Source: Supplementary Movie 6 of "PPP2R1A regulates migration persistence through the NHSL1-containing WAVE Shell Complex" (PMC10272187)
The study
The authors study how migrating cells control the branched actin networks that drive lamellipodia, the thin protrusions at the cell front. Branched actin is nucleated by the Arp2/3 complex. They examine PPP2R1A, known as a scaffold subunit of the PP2A phosphatase, using proteomics, migration assays and live imaging.

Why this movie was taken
It is part of the live localisation of PPP2R1A. B16-F1 cells were chosen because they develop prominent lamellipodia. They were transiently transfected with two fluorescent fusion proteins: GFP-ARPC1B, a tagged subunit of the Arp2/3 complex that marks branched actin, and mScarlet-PPP2R1A. No drug or depletion is applied. Three panels of the same field: left, GFP-ARPC1B in grey; middle, mScarlet-PPP2R1A in grey; right, merge with ARPC1B in green and PPP2R1A in magenta (overlap appears white). Laser scanning confocal microscope, 63x oil objective, one image every 10 s, clock from 0 to 300 s. Scale bar 10 µm.

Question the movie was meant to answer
Where is PPP2R1A in a live cell that forms lamellipodia, and how does its distribution compare with that of the Arp2/3 subunit over time?

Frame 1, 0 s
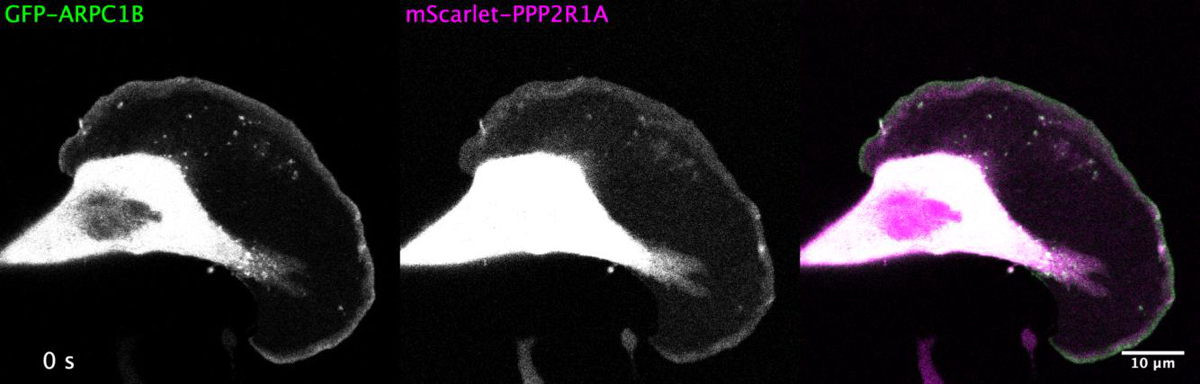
This B16-F1 melanoma cell is polarised, with a thick body holding the nucleus and a broad, thin fan ending in a lamellipodium. In such cells, Rac activates the WAVE complex at the front membrane, WAVE switches on Arp2/3, and Arp2/3 nucleates actin branches whose growing ends push the membrane outward. The network then flows rearward and disassembles, recycling Arp2/3. PPP2R1A is the scaffold that normally joins PP2A's catalytic and regulatory subunits; the movie asks whether it also occupies this front.

ARPC1B already forms a narrow, nearly continuous rim about 1 µm wide around the convex edge, so branched actin lines the whole front, although one frame cannot show whether it is advancing. PPP2R1A is also enriched along this edge, but stands out less from the lamella, in a band about one and a half times as wide that reaches farther back than the ARPC1B rim. Some of that band could reflect greater thickness there, since no volume marker is present. ARPC1B also marks puncta in the lamella, probably endosomes or other vesicles carrying branched actin; most have a faint PPP2R1A counterpart. The nucleus holds less ARPC1B than the cytoplasm around it, whereas PPP2R1A fills both. Both proteins have large pools in the cell body, where saturation prevents comparison of their amounts.

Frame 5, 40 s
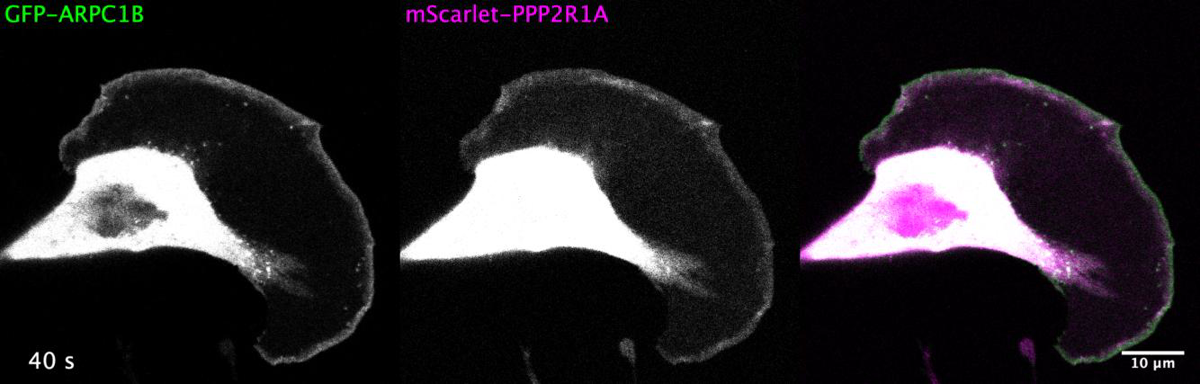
The lamellipodium is now advancing unevenly: its upper arc and upper-right shoulder have moved outward by roughly 1-3 µm in 40 s, while the far right edge has barely moved. The shoulder ends in a pointed corner, probably where neighbouring segments extend at different rates. ARPC1B stays at the moving edge, as expected if new branches keep forming there while older network is left behind. PPP2R1A's broader band moves with it, so its enrichment follows the protrusion rather than marking a fixed site.

Short stretches of the lower-right rim and left flank brighten in both proteins, then fade by 40 s. The one on the left flank slides about 4 µm along the edge toward the upper arc between 0 and 30 s. These are probably brief ruffles, where the edge folds or lifts; extra thickness alone would raise both signals, so they are weak evidence for co-recruitment.

The lamella loses most of its ARPC1B puncta. Those that persist from frame to frame mostly stay within about 0.5 µm of where they were, and the outer ones fade in place while others appear nearer the cell body. This fits short-lived Arp2/3 sites or vesicles leaving the focal plane better than steady inward transport.

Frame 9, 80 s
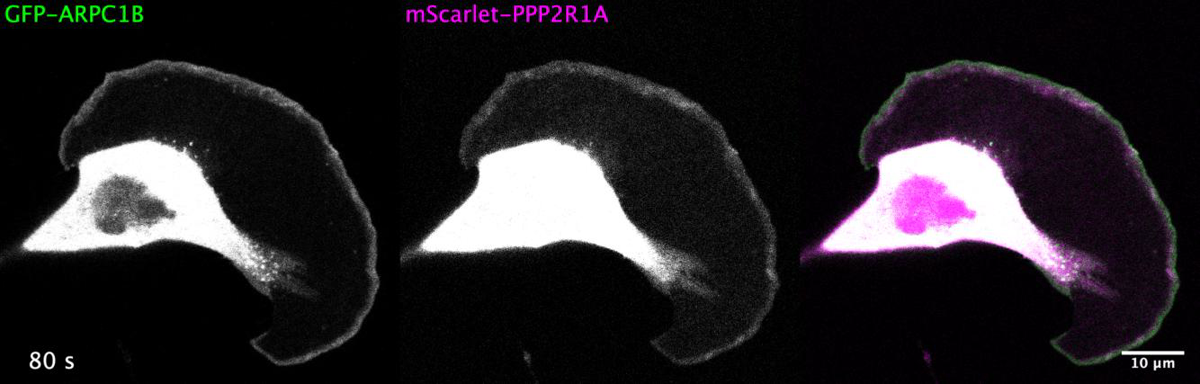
The cell's rear is following its front. The upper lamellipodium gains roughly another 1 µm and the far right edge less, while the wedge of cell body behind the nucleus narrows, its visible apex drawing in by about 3 µm, and the nucleus shifts forward by about 1.5 µm. The true rear end is still outside the field. Myosin II contraction probably drives this narrowing, though it is not labelled.

A brighter patch meanwhile travels along the edge. Both proteins rise together, by about 1.3-1.8 times, in a stretch that passes from the upper arc to the shoulder, covering about 11 µm in 40 s, or 0.3 µm/s. The shoulder's pointed corner also slides about 4 µm down the edge before flattening by 80 s. Probably a low ruffle or a local burst of actin assembly is running along the front, rather than each segment acting alone. The left flank's notched, folded edge becomes a continuous ARPC1B-lined rim, so lagging segments are resuming extension.

PPP2R1A remains along the advancing front, again in a broader band. Its gain in the moving patch resembles that of ARPC1B, so thickening could explain it.

A few ARPC1B puncta reappear near the upper edge at 60-70 s, then fade.

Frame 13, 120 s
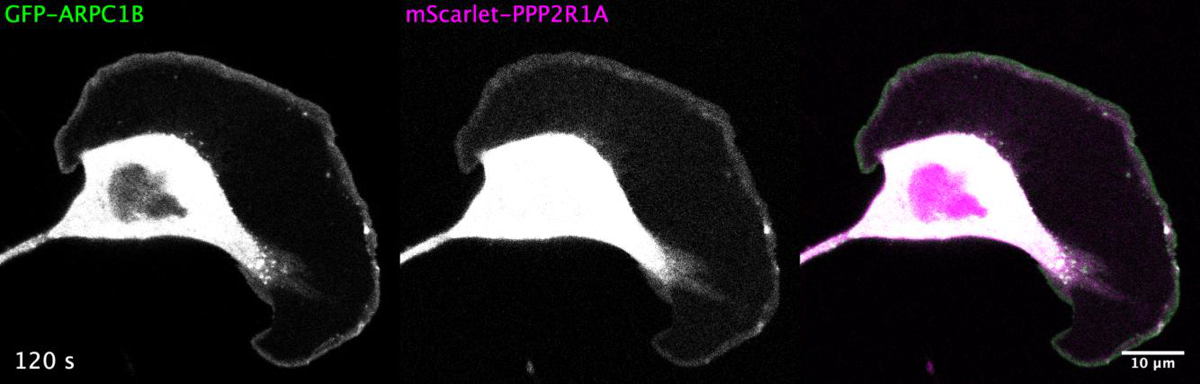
The rear of the cell is now catching up. The trailing wedge of the cell body narrows into a thin tail from 90 s, which still runs out of the field and then thickens, and the nucleus moves about 3 µm toward the front, faster than before, while the upper lamellipodium gains only 1-2 µm. Cytoplasm and nucleus are probably being drawn forward by actomyosin contraction, with the tail held by adhesions that have not released.

The front's earlier smoothing was temporary. A bright, inward-bent fold starts at the shoulder at 80-90 s and runs down the right flank, covering more than 10 µm by 110 s, roughly 0.3-0.5 µm/s, in the same direction as the earlier patch. It leaves a corner at the shoulder behind it and breaks up into bright spots by 120 s. A notch also returns on the left. The disturbance is probably handed from one edge segment to the next, through spreading actin assembly or membrane tension, rather than arising at one poorly attached site. ARPC1B puncta left just behind this edge could be ruffle remnants or newly internalised vesicles.

PPP2R1A brightens in the fold in step with ARPC1B, where thickness again confounds recruitment. Its broad band along the smoothly advancing upper arc is better evidence that it accompanies protrusion.

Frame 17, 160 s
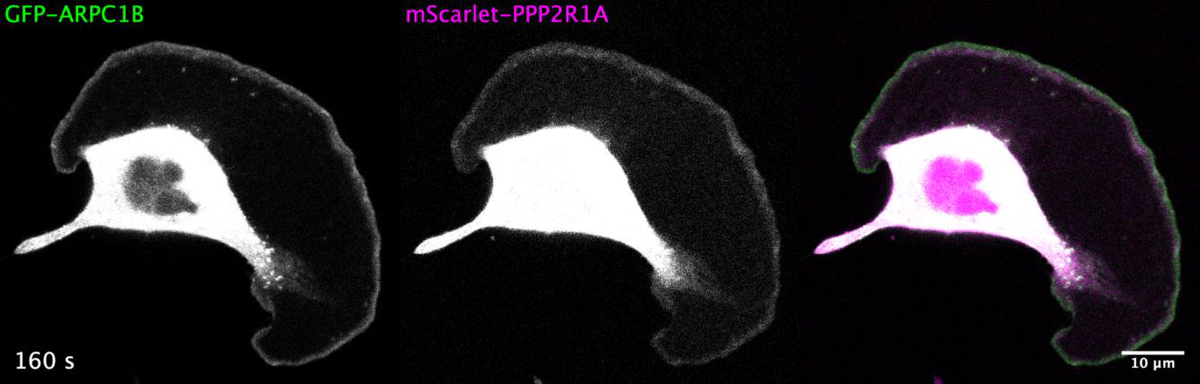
The cell is now pulling in its tail. The tip slides into view at 150 s and retracts by about 2 µm more by 160 s, ending blunt and rounded as if its hold on the substrate has given way. Actomyosin tension probably reels it in once rear adhesions loosen. The nucleus advances another 2-3 µm and becomes more clearly lobed, either deforming as it is pulled forward or rotating through the focal plane.

The upper front gains 1-2 µm, and the left notch and right-flank dent fill out as the bright folds fade, although a small new kink forms just below the shoulder at 150-160 s. The edge recovers once a fold has passed, and extension resumes.

From 140 s, ARPC1B puncta in the upper lamella stay almost stationary while the edge moves away. That argues against directed transport and suggests structures held at the membrane, perhaps endocytic sites. Most of them carry a faint PPP2R1A signal as well, roughly a third as strong as their ARPC1B signal on this display, which could mean a little PPP2R1A at these sites, extra local thickness or some signal crossover. PPP2R1A's broad band continues to accompany the advancing edge, even with the large folds gone.

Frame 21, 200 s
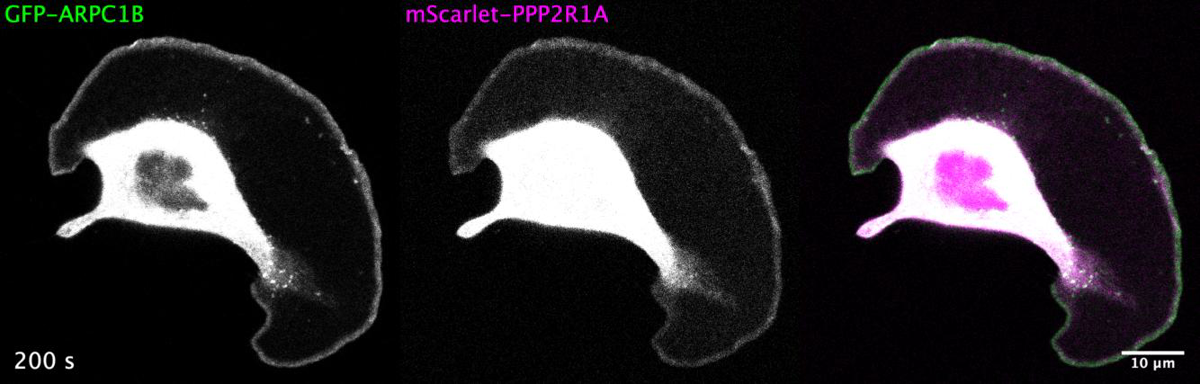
The cell is now reeling in its tail quickly. The tip moves about 7 µm toward the body at roughly 1-3 µm every 10 s, fastest at first, and the tail becomes a shorter, blunt process. This fits the adhesion release suggested earlier, with actomyosin contraction and elastic recoil probably drawing it in. The nucleus moves only about 2 µm and keeps its deep cleft, so the tail is shortening much faster than the cell is travelling.

The upper arc and left flank gain up to another 1 µm or so. A step on the left flank at 180 s straightens, leaving a sharp corner at its lower end. At the shoulder, ARPC1B brightens from about 170 s in a renewed fold, which slides about 4 µm down the right flank by 200 s. It takes the same direction as the fold at 80-110 s but moves more slowly, about 0.15 µm/s. PPP2R1A also brightens there, where thickness confounds recruitment, but its band still follows the smoother upper arc.

Two near-stationary ARPC1B puncta last until 180 s, then disappear while others appear elsewhere, which fits short-lived actin or endocytic sites.

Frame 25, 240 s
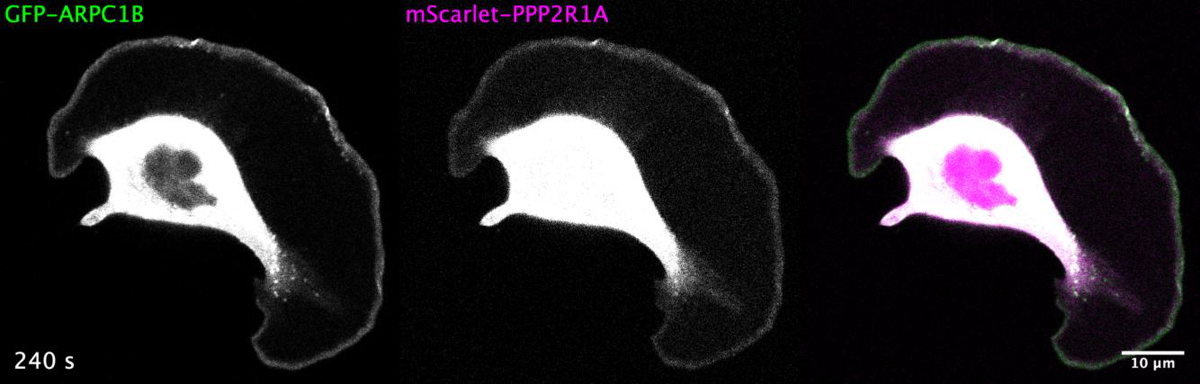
The cell's front now carries two moving folds, and the edge stalls only where a fold sits. On the upper arc, ARPC1B flares from about 200-210 s into a bright stretch that slides about 6 µm toward the shoulder by 240 s, shrinking to a spot; the arc beneath it hardly advances, while the arc on either side gains about 0.5-1 µm. On the right flank just below the shoulder, a second fold brightens at 220 s, dents inward at 230 s and climbs toward the upper arc, the reverse of the earlier folds there. Farther down, the right flank extends by about 1 µm. Branched actin probably keeps assembling in both folds, but the edge there lifts or bends instead of advancing.

PPP2R1A brightens in the same folds and moves with them, again confounded by thickness. More informatively, its band remains on the right flank as it extends smoothly.

Tail retraction slows to a steady 1 µm or so every 10 s, probably because less stretched material remains to be pulled in. The nucleus moves nearly 2 µm and its rounded lobe becomes more distinct. The isolated lamellar ARPC1B punctum stays put until 220 s, then fades, again favouring a short-lived site over inward transport.

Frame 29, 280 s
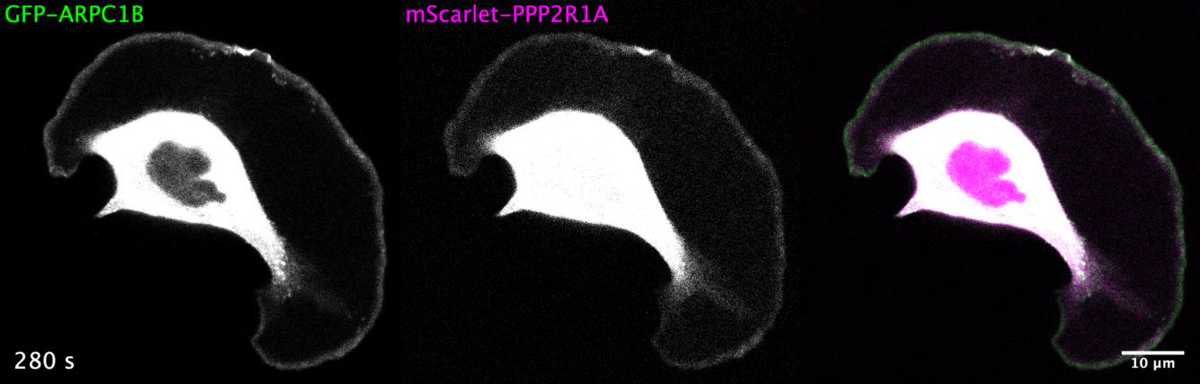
The front's two folds now run toward each other along the edge. The upper-arc fold moves a further 8-10 µm toward the shoulder at 0.2 µm/s or slightly faster, while the shoulder's fold climbs about 12 µm the opposite way at roughly 0.3 µm/s, nearly meeting it by 280 s. Neighbouring segments probably switch in turn between extending and folding, with spreading Rac-WAVE-Arp2/3 activity or transmitted membrane tension carrying the disturbance. In fish keratocytes, travelling waves of protrusion appear when adhesion is strong (PMC3086868), so weak adhesion need not be the cause here. Behind the first fold, the upper arc regains smooth extension, up to about 1 µm; ARPC1B puncta remain in its wake, perhaps as ruffle remnants. The far right flank has nearly stalled again.

PPP2R1A brightens and moves with both folds, which fits thickness as well as recruitment. Its band persists on the smooth upper arc. Both proteins have dimmed together across the whole front since 240 s, probably through a focus change, so a fainter flank says nothing specific about PPP2R1A.

The tail tip draws in by another 3 µm, losing its bulb to become a pointed stub, while the nucleus shifts just over 1 µm. Rear retraction is slowing.

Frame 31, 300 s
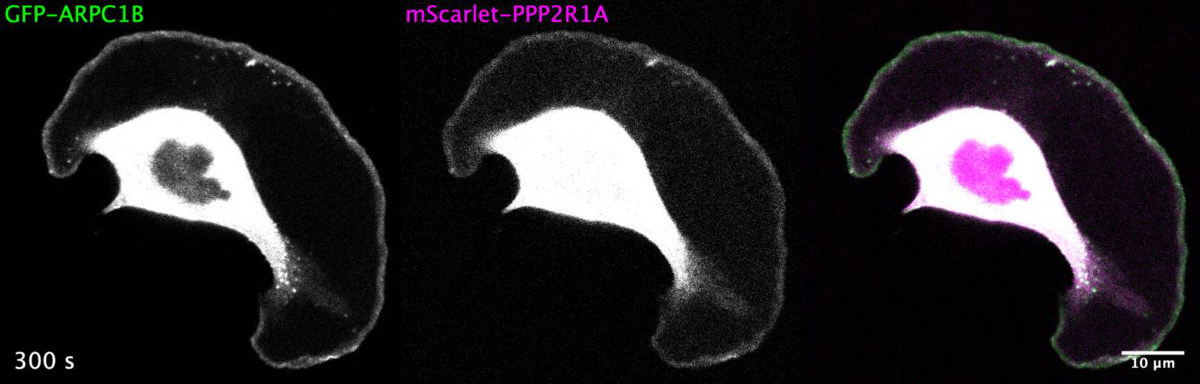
The shoulder is restoring a smooth lamellipodium after its two folds converged. The bright fold shrinks by 290 s and by 300 s is a short ARPC1B-rich remnant about 2 µm behind a continuous rim. It has slipped roughly 1 µm inward since 290 s, while the rim ahead of it has gained at most about 0.5 µm. Arp2/3-driven growth has probably resumed ahead of the collapsing ruffle, which is carried back with the older network. A row of ARPC1B puncta trails along the former fold, strengthening the ruffle-remnant idea, though internalised vesicles remain possible.

PPP2R1A also marks the main remnant, where residual thickness could explain it, and is faint or absent in the puncta. Its band lines the re-formed shoulder and the neighbouring arc. Across the movie, PPP2R1A therefore accompanies the ARPC1B-rich front, while extending about 0.5 µm farther behind it and also filling the nucleus and cell body; this shows shared location, not binding or phosphatase activity.

The nucleus shifts by less than 1 µm and the tail tip by about 1 µm, leaving a stub only about 3 µm long, so rear retraction has nearly finished.

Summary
This B16-F1 cell migrates by coupling Arp2/3-driven extension at its front to contraction at its rear. In such cells, Rac and WAVE activate Arp2/3 at the front membrane, and branched actin pushes it outward. Here ARPC1B lines the convex edge throughout, while the upper arc advances about 7-8 µm in 300 s and the far right flank only about 2-3 µm, so the protrusion is lopsided. Bright patches and folds run along the front throughout: from the left flank toward the arc at 0-30 s, along the arc to the shoulder at 40-80 s, down the right flank at 80-110 s, and again from the shoulder at 170-200 s. From about 200-220 s one fold crosses the upper arc while another climbs from the right flank; they converge at 280-290 s and leave an ARPC1B-rich remnant behind a restored rim at 300 s. The rear narrows into a tail from 90 s, whose tip enters the field at 150 s, retracts fastest at 150-170 s and is a small stub by 300 s, probably through actomyosin contraction and adhesion release. The cell body keeps pace with the upper front, so the lamella between them stays about 12 µm deep.

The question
PPP2R1A occupies the lamellipodium as well as the cell body and nucleus, and its edge enrichment moves with the ARPC1B-lined front. The movie answers this partly. Smooth, advancing edge, as on the upper arc at 120 and 160 s, gives the best evidence, because folds add less thickness there; 300 s shows the band again along the re-formed shoulder. The distributions differ: ARPC1B forms a rim about 1 µm wide, while PPP2R1A forms a lower-contrast band up to about one and a half times as wide, peaking and ending roughly 0.5 µm farther back; the difference in width shrinks later. In folds both rise by similar factors. Most ARPC1B puncta have only a faint PPP2R1A counterpart, and some have none. Without a volume marker, some enrichment could reflect thickness, and body saturation prevents comparing pools. Overlap at this resolution shows neither binding nor phosphatase activity.

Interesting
First, folds travel along the edge at about 0.15-0.5 µm/s throughout the movie, mostly from the left flank toward the right, but one reverses at 220 s and runs into another. This could reflect spreading Rac-WAVE activity or transmitted membrane tension; keratocytes on strongly adhesive surfaces show travelling protrusion waves (PMC3086868). I am sure of the motion, but not its cause. Imaging a Rac sensor and a tension probe, with edge kymographs, would help separate them.

Second, near-stationary ARPC1B puncta appear and fade in the lamella (from the first frames, and clearly at 140-180 s), and others trail a collapsed fold (300 s). They could be endocytic sites or ruffle remnants, perhaps different in each case. I am fairly sure most are not being carried inward. Clathrin and endosome markers with TIRF imaging would test what they are.

Third, the nucleus becomes deeply lobed as the tail narrows and retracts (80-240 s) and stays cleft. Contractile forces might deform it, but rotation through the focal plane is possible, so my confidence is low. Three-dimensional imaging with a lamin marker, with and without myosin II inhibition, would distinguish these.

